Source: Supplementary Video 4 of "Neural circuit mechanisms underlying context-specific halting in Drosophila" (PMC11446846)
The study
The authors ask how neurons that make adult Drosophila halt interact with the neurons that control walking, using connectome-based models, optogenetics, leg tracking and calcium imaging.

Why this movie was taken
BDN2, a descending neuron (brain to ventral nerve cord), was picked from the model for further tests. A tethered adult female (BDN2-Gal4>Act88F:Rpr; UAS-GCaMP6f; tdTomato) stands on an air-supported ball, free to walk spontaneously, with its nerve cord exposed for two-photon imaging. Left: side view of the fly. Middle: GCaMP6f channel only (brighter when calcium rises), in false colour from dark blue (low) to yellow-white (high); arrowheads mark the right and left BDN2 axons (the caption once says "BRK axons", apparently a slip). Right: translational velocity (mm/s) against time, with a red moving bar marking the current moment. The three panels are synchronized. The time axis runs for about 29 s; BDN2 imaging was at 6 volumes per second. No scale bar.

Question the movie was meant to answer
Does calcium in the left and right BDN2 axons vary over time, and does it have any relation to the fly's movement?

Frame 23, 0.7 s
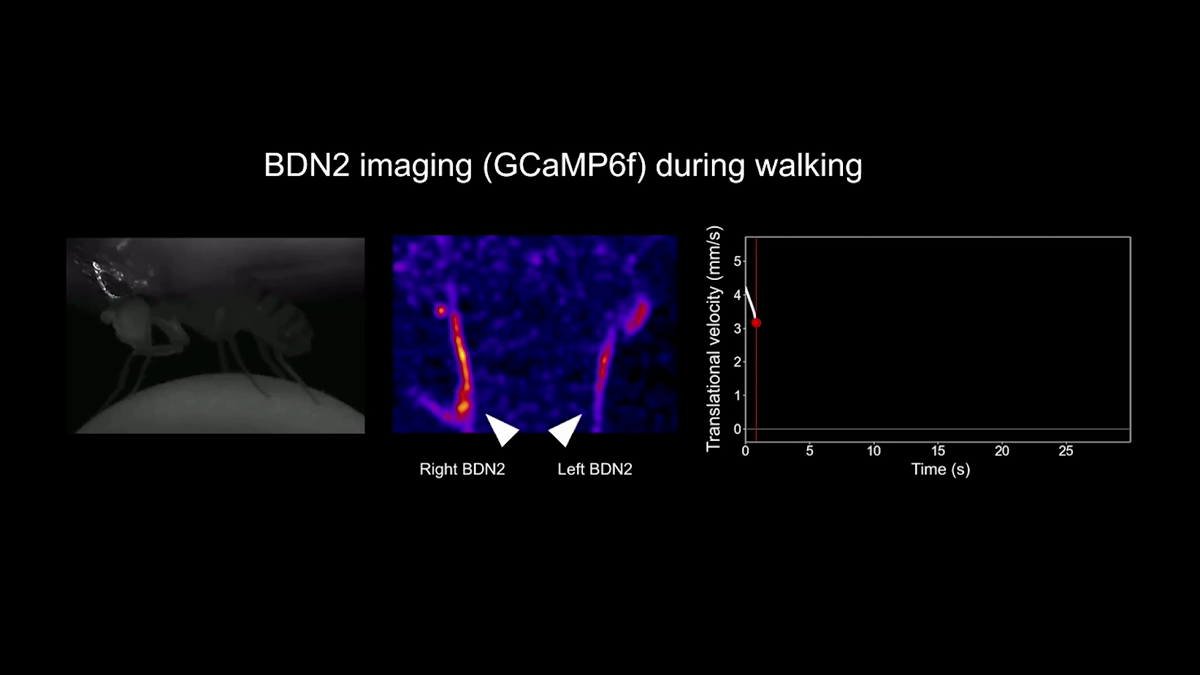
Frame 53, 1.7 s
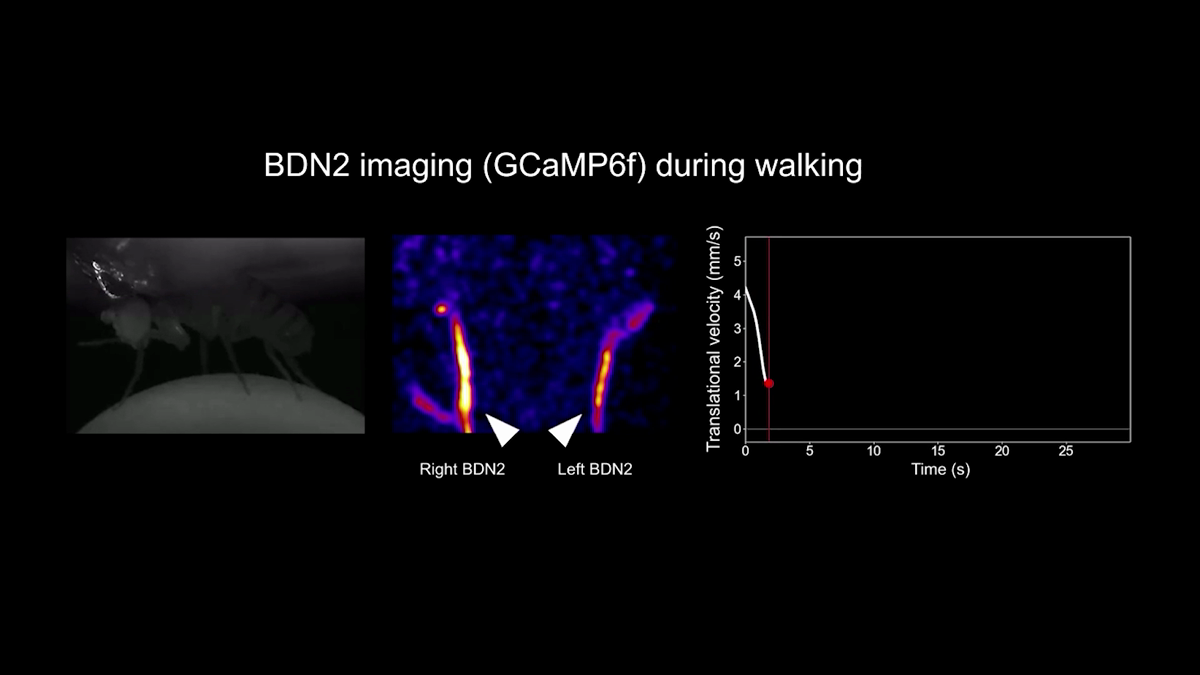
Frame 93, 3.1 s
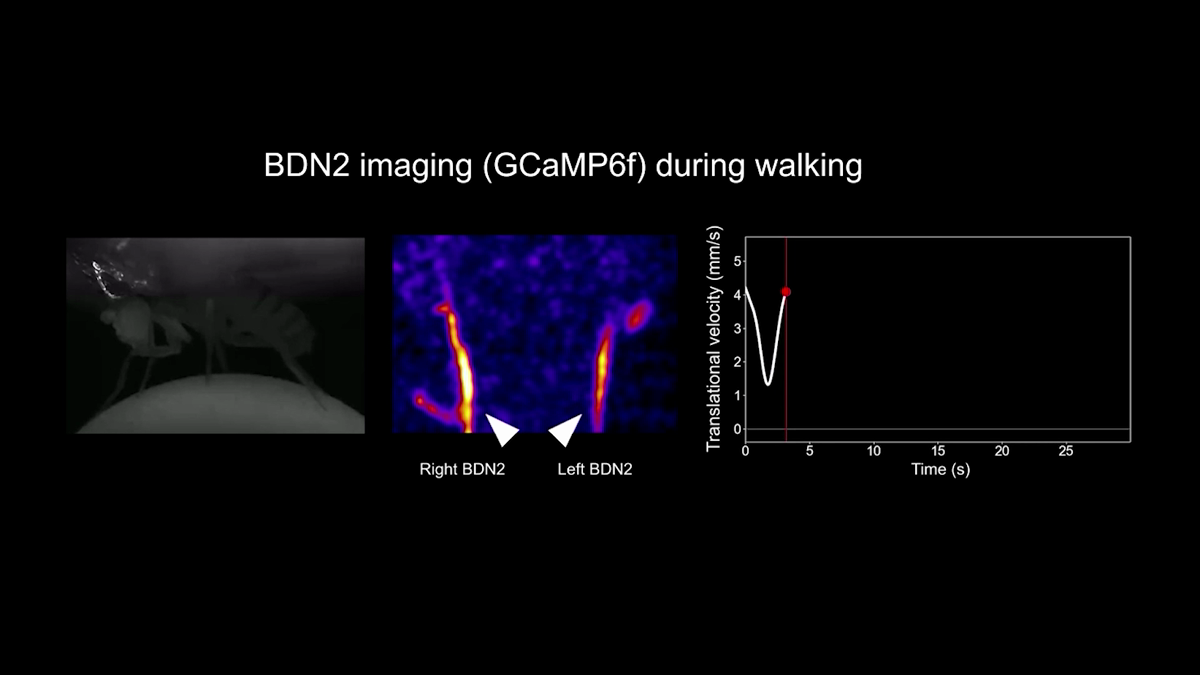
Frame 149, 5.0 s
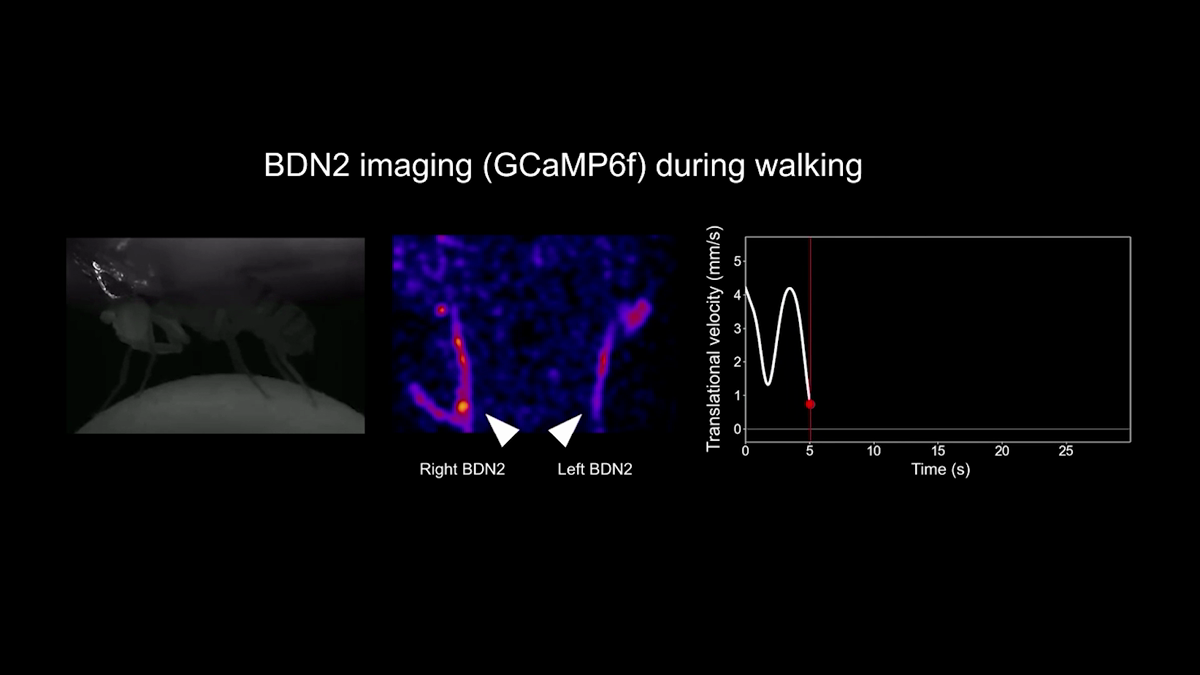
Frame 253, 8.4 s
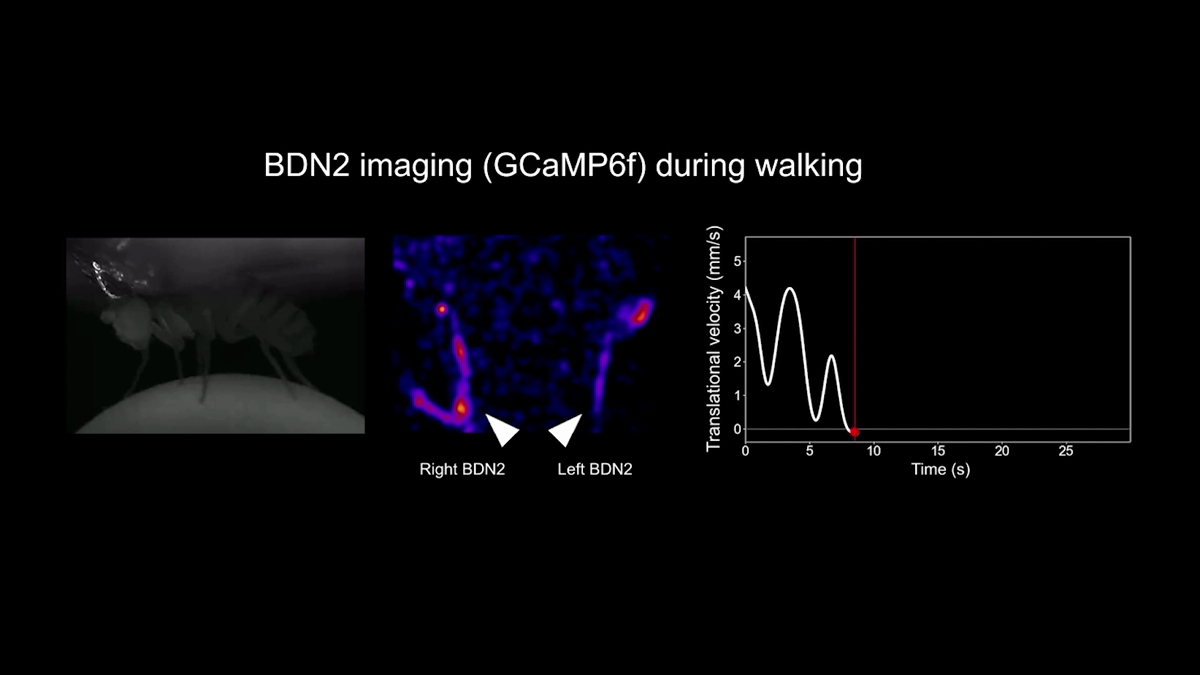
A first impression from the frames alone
BDN2 calcium falls before the last step, but rises with the first step. The frames show both axons dimming a few tenths of a second before the legs are still, about halfway down at or up to 0.2 s before the stop. Starts align within about one imaging sample. GCaMP6f decay should delay the optical fall (established knowledge), so firing probably eased earlier still (inference). This would mean the descending drive is withdrawn ahead of the halt and the leg circuits coast through the last step, rather than a nerve-cord brake stopping the legs while BDN2 keeps firing.

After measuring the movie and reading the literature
Walk-command neuron dims just before fly stops
In one tethered fly, calcium in a pair of walking-command nerve fibres had begun to fade before the legs went still at all ten stops, while at starts it rose at about the time of the first step; this movie cannot tell whether the command is withdrawn early or simply follows a fly that is already slowing.

BDN2 is a brain-to-nerve-cord neuron that promotes forward walking. The claim is that its axons dim before the last step but brighten with the first. The deciding question, whether the command leaves before the fly slows or follows a fly already slowing, cannot be answered here: my comparison of calcium with speed failed to detect artificial 0.1-0.3 s advances.

What is seen, in one fly, is a real timing difference. At 10 of 10 stops both axons had lost the first 30% of their signal before the legs were still. At half height the left axon led at 10 of 10 (median 0.22 s) and the right at 9 of 10 (0.15 s). At starts, half height came before the legs in 4 of 8, median delay 0.02-0.03 s. The lead survives every leg threshold tried, and a slow sensor locked to the legs rarely gives such a difference. Sideways motion and focus are poor explanations, because a neighbouring blob stays steady while the axons double. A fixed synchronisation error cannot shift starts and stops differently.

Several measurements narrow the claim. When the legs stop, a median 35% of the signal remains, and 70% of the fall is complete beforehand in only 5 of 10 (right) and 7 of 10 (left). So the drive is being turned down, not already off. At starts the first 30% of the rise precedes the legs in 6 of 8 and 7 of 8, by less than one imaging sample, so starts are not perfectly aligned either.

I favour the simplest cause: BDN2 follows forward speed, and the fly slows before its last step. Brightness tracks plotted speed while the legs move (r about 0.8). This is inference. Visible leg slowing occupies only the last 0.1-0.2 s, later than the start of dimming, which leaves room for early withdrawal. Coasting, spike timing and cause are untested.

The velocity trace lags the visible legs by about 0.6 s. Legs and ball are coupled, so absolute leads cannot be read from these panels, and the roughly -0.4 s peak in Fig. 3l may share that delay (inference).

The paper reports the correlation with speed and likens walk-OFF to lifting the foot off the gas; I saw no stop-aligned BDN2 activity in it. Halting when a descending neuron's discharge is interrupted was described in crickets in 1992, as reviewed in PMC7047666. What is left as new is the start/stop difference. Raw traces from the authors' three flies, aligned to 200 Hz leg tracking and unsmoothed ball speed, would settle it.

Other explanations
1. BDN2 drive is withdrawn ahead of both slowing and stopping, and leg circuits coast (the reader's account). About 0.25. For: dimming has begun before 10 of 10 stops in both axons and a legs-locked sensor model fails. Against: 35% of the signal remains at the stop, and 70% of the fall is complete before it in only 5 of 10 and 7 of 10. Coasting itself needs light-off or silencing data aligned to legs, which no movie I opened gives. The paper says BRK, the nerve-cord brake, is recruited only in a subset of halts linked to ball-pushing or grooming: compatible, not a test.

2. Display or synchronisation error as the sole cause. About 0.1. For: the plotted velocity lags the visible legs by about 0.6 s, though legs and ball are physically coupled, so absolute leads cannot be trusted. Against: a fixed shift moves starts and stops equally and cannot make a 0.17-0.25 s difference.

3. Tissue motion or focus. Below 0.05. Axon position and the neighbouring blob are steady.

4. Efference copy or feedback from slowing legs rather than command. About 0.1; not excluded by timing. Against: activating BDN2 starts walking and silencing it lowers forward velocity.

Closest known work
Nearest: PMC11446846 (source, opened). Same neuron and experiment; reports the speed correlation and the walk-OFF idea. Left as new: only the start/stop timing difference relative to the legs, in one fly.

PMC7047666 (review, opened in passages): recounts Böhm & Schildberger 1992, in which activating one cricket descending neuron started walking and interrupting its discharge halted it. Same principle of drive withdrawal; different animal, causal, no last-step timing in what I read. The 1992 paper itself was not opened.

PMC12778575 (opened in passages): steering descending neurons whose firing leads rotational velocity and stride length by about 150 ms, partly attributed to ball inertia. Similar lead; turning, not stopping.

PMC10098025 (review, opened in passages): lamprey Start, Maintain and Stop cells; a contrasting scheme with an active stop burst.

PMC10168698 (opened in passages): fly brain regions active before walk onset; no BDN2.

PMC9605690 (opened in passages): descending populations encode walking; slow GCaMP6s decay limits offset timing.

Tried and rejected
- Calcium-against-speed lag as the deciding test: pooled lags looked equal (0.46 rise; 0.42-0.48 fall), but injected 0.1-0.3 s advances went undetected and per-event intervals are wide. Withdrawn as evidence.
- Summed RGB as intensity: non-monotonic, gave a false floor.
- Frame-difference ratio as stride speed: saturates; shows slowing only in the last 0.1-0.2 s.
- Front, mid and hind legs separately: all drop within about 0.1 s of each other, so one pair stopping early does not explain the lead.
- Legs-locked calcium with a slow sensor: fails to reproduce the stop lead.
- Video 5 for coasting after light-off: no off period seen in the sampled frames.

